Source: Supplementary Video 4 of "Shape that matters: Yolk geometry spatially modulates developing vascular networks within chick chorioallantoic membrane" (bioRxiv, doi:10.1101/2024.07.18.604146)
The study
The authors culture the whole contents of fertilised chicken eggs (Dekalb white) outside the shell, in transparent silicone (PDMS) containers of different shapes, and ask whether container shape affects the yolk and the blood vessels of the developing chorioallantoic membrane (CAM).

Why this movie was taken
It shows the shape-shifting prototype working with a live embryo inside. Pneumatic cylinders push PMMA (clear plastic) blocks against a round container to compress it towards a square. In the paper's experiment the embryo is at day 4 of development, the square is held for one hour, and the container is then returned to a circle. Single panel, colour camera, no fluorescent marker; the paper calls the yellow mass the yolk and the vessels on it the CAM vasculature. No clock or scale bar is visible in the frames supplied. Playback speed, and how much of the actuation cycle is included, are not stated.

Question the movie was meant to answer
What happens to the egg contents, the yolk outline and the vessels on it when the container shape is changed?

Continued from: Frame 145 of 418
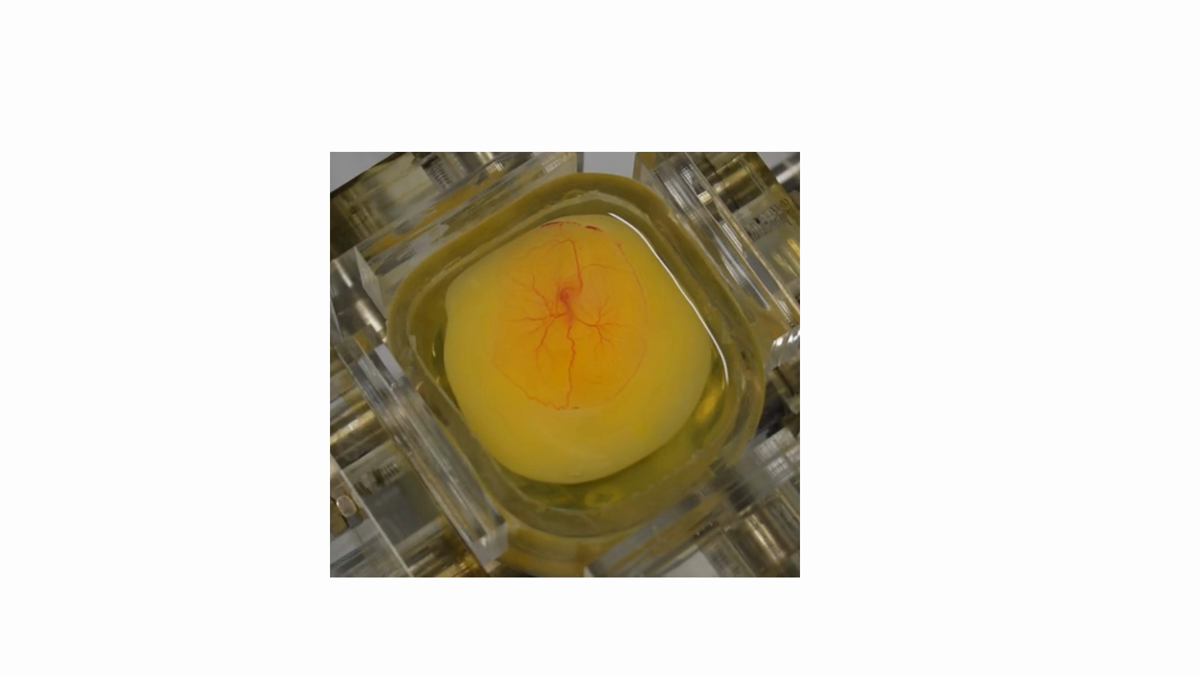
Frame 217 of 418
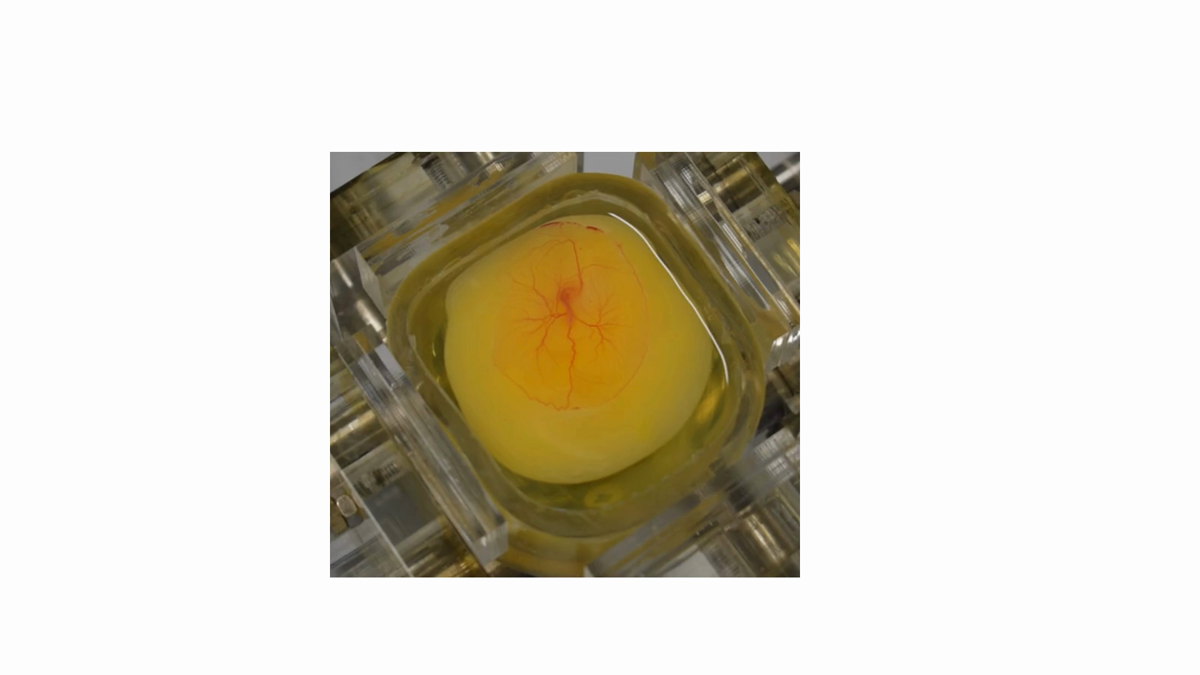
The egg contents are almost at rest, but the vascular bed still creeps although the walls now hold still. The embryo, lateral trees and axial trunks drift together by about 0.2% of the yolk width toward the corner opposite the hollowed shoulder, while the pressing blocks do not move measurably. A slow movement under a fixed squeeze is what a soft, viscous body does as yolk and albumen finish redistributing. The yolk keeps its blunt corners, straightened flanks and small hollow, with albumen still separating it from much of the wall.

Slight differences in the sharpness of the fine branches are no larger than variation between frames. The marginal vessel's short, darker stretches at the yolk edge closest to the embryo are probably wider or more blood-filled segments of the sinus terminalis. They travel with the bed and neither spread nor fade, which argues against a growing leak there during the hold. Whether blood is moving through them remains unresolved, and elastic recovery of the yolk cannot be tested until the walls are released.

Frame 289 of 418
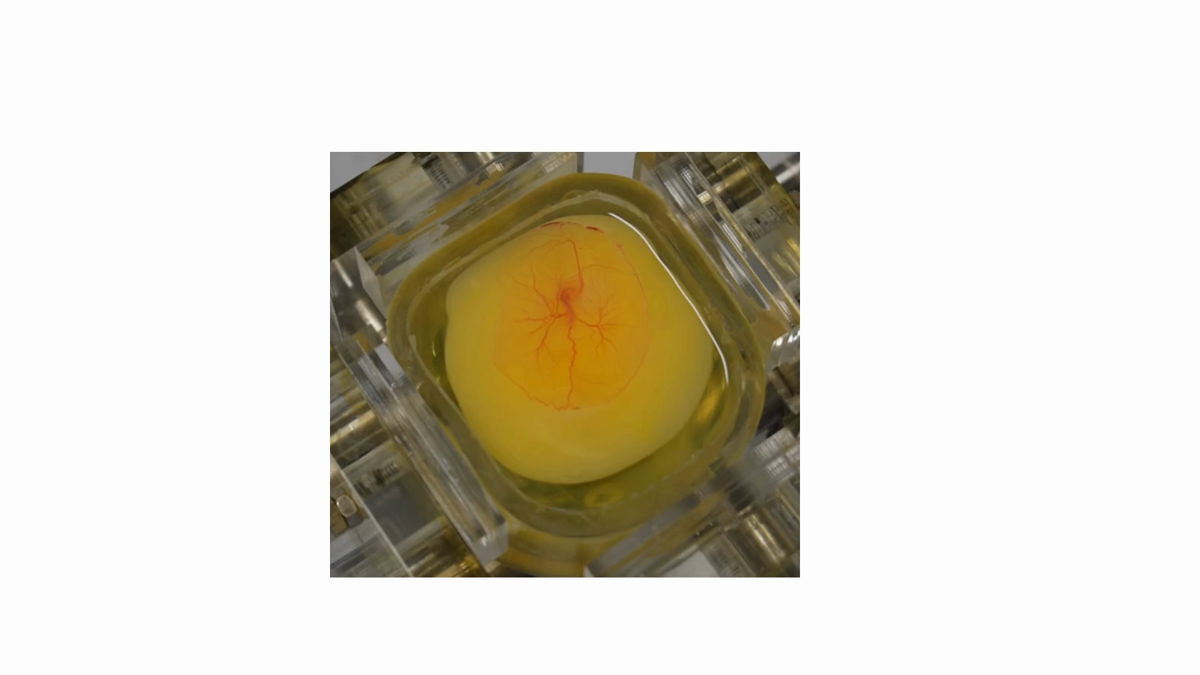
The egg contents are very nearly at rest under the squeeze, and the slow drift of the vascular bed is fading. The embryo, lateral trees and axial trunks move together by about 0.1% of the yolk width in the same direction as before, less than in the previous stretch of equal length, while the walls stay fixed. A slowing creep of this kind suggests that yolk and albumen are approaching balance with the confinement. The yolk keeps its blunt corners, straightened flanks and small hollow, and the albumen margin stays smooth.

The marginal vessel keeps its course and its contrast, so there is no sign that it loses blood. Its dark segments near the yolk edge neither lengthen nor spread, which again argues against a growing leak. With the walls still pressed in, the movie has not yet shown whether the reshaping is reversible.

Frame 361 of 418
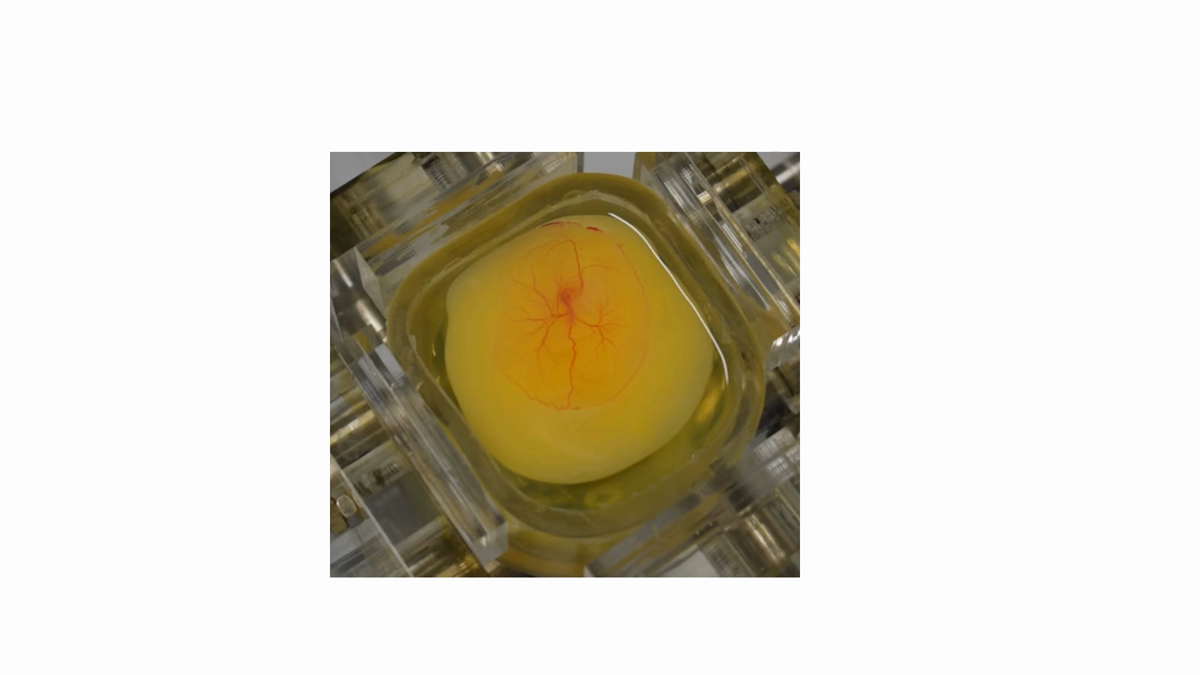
The egg contents remain almost at rest in the squared container. The embryo and its vessels drift by only about 0.1% of the yolk width, along the same direction as before, and the walls do not move. The yolk keeps its blunt corners, straightened flanks and small hollow beside one shoulder, and the albumen edge stays smooth. The present shape is therefore still best explained by confinement balanced by the yolk's envelope, with a last trace of viscous settling and no sign of the envelope giving way.

The lateral trees, axial trunks and marginal vessel keep their spacing and stay filled with blood. The dark segments of the marginal vessel keep their length and sharp edges, so any blood there still appears contained. The finest branches vary slightly in contrast, but no more than between neighbouring frames, so this is not evidence of vessels filling or emptying. The layout's tolerance of the hold is now well supported, while perfusion and recovery after release remain untested.

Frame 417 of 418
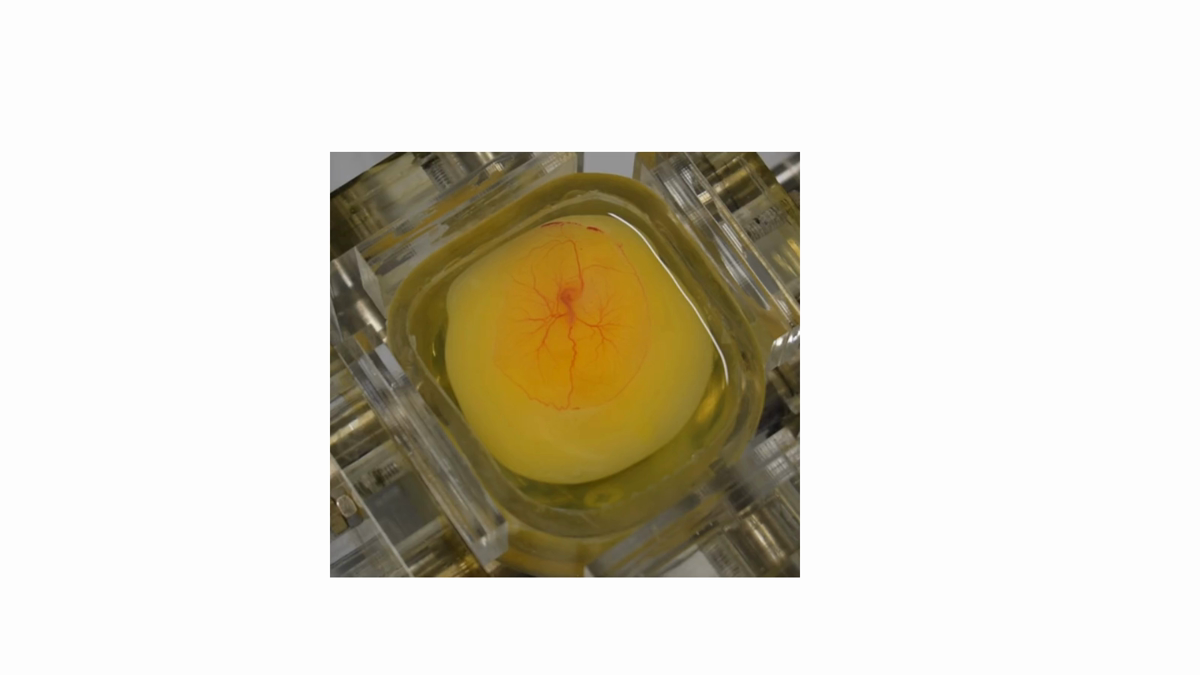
The egg contents stay essentially at rest up to the end of the movie, and the drift of the vascular bed has almost stopped. The yolk keeps its blunt corners, straightened flanks and small hollow, while the embryo, lateral vessel trees, axial trunks and marginal vessel keep their spacing and stay blood-filled. The dark marginal segments still do not spread.

Overall, the walls reshaped the yolk quickly through the albumen and then let it settle slowly. The yolk is about 2% narrower between each pair of pressed sides and about 1% longer along the embryo's axis, a blunted, uneven version of the square rather than a copy of it, probably because albumen cushions it and tension in its envelope resists sharp corners. The vascular bed ends about 1.6% of the yolk width from where it began, with its spacing changed by less than 1% on average and no visible rupture or growing leak.

The walls are never released here, so whether the yolk springs back cannot be judged. Nor can heartbeat, perfusion or vessel remodelling, so the preserved layout shows mechanical tolerance rather than normal function.

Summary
The chick embryo lies on a soft yolk, with a blood-filled bed around it, probably mostly yolk sac vessels: lateral trees, axial trunks and a marginal vessel. Albumen lies between much of the yolk and the wall, so wall force probably reaches the yolk through fluid.

Real time is unknown, so events are timed by frame. The contents are still until about frame 51. From frame 52 the first pair of blocks straightens and pinches the yolk flanks, and at frame 54 a third block comes in at right angles. The embryo and vessels are carried about 2% of the yolk width by frame 55, swing back past their start by frame 59, and settle near it by frame 65 as albumen ripples clear. The walls keep closing slowly until about frame 130. The bed then drifts a further 0.5% of the yolk width between frames 145 and 417 while the walls hold still, at a falling rate.

The yolk was already uneven at frame 1, with a broad corner and a slight hollow beside one shoulder, so not all of its final outline comes from the squeeze. The straightening of the flanks beside the pressing blocks does.

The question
The movie answers this partly. Frames 1, 53 and 65 show that squaring the container quickly disturbs the albumen and moves the yolk flanks in. By frame 417 the yolk is about 2% narrower between pressed sides and about 1% longer along the embryo's axis, so it does not copy the square. The vessels sway with the yolk surface, but keep their branching and end with their average spacing changed by less than 1%. Apparent distortions of a few per cent between frames 54 and 65 coincide with moving fluid, so they may be partly refraction. The vessels remain blood-filled, with no visible tearing or growing leak. Frames 145, 217 and 417 show a nearly stable state with slow, fading creep.

The movie does not show release, so recovery of the yolk is untested; in the paper's Supplementary Video 3 the prototype's container, filmed without an embryo, returns to a circle. Nor can it show heartbeat, flow, changes in yolk depth or vessel growth. With one egg and no unsqueezed control, small yolk changes remain uncertain.

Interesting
1. The marginal vessel has short dark segments at the yolk edge nearest the embryo. They are already present at frame 1 and do not grow, so the squeeze did not cause them. They could be wide, blood-rich stretches, vessel seen edge-on where the yolk curves away, or old pooled blood. I am sure they are there, but not what they are. Side views and injected fluorescent dextran would separate these.

2. The vascular bed swings and then creeps almost as one sheet, even after the walls stop. This could be viscous settling of yolk and albumen, or slow relaxation of the yolk's envelope. I am sure of the drift, about 0.5% of the yolk width, but not of its cause. Surface beads tracked with a known frame rate, in eggs with and without extra albumen, would separate these.

3. The long axial trunk away from the embryo is wavy both before and after the squeeze. That slack could let it absorb stretch without narrowing, or the waviness could simply be normal growth. I am moderately sure of the waviness and unsure of its role. Measuring vessel length, diameter and flow during graded stretch would test it.

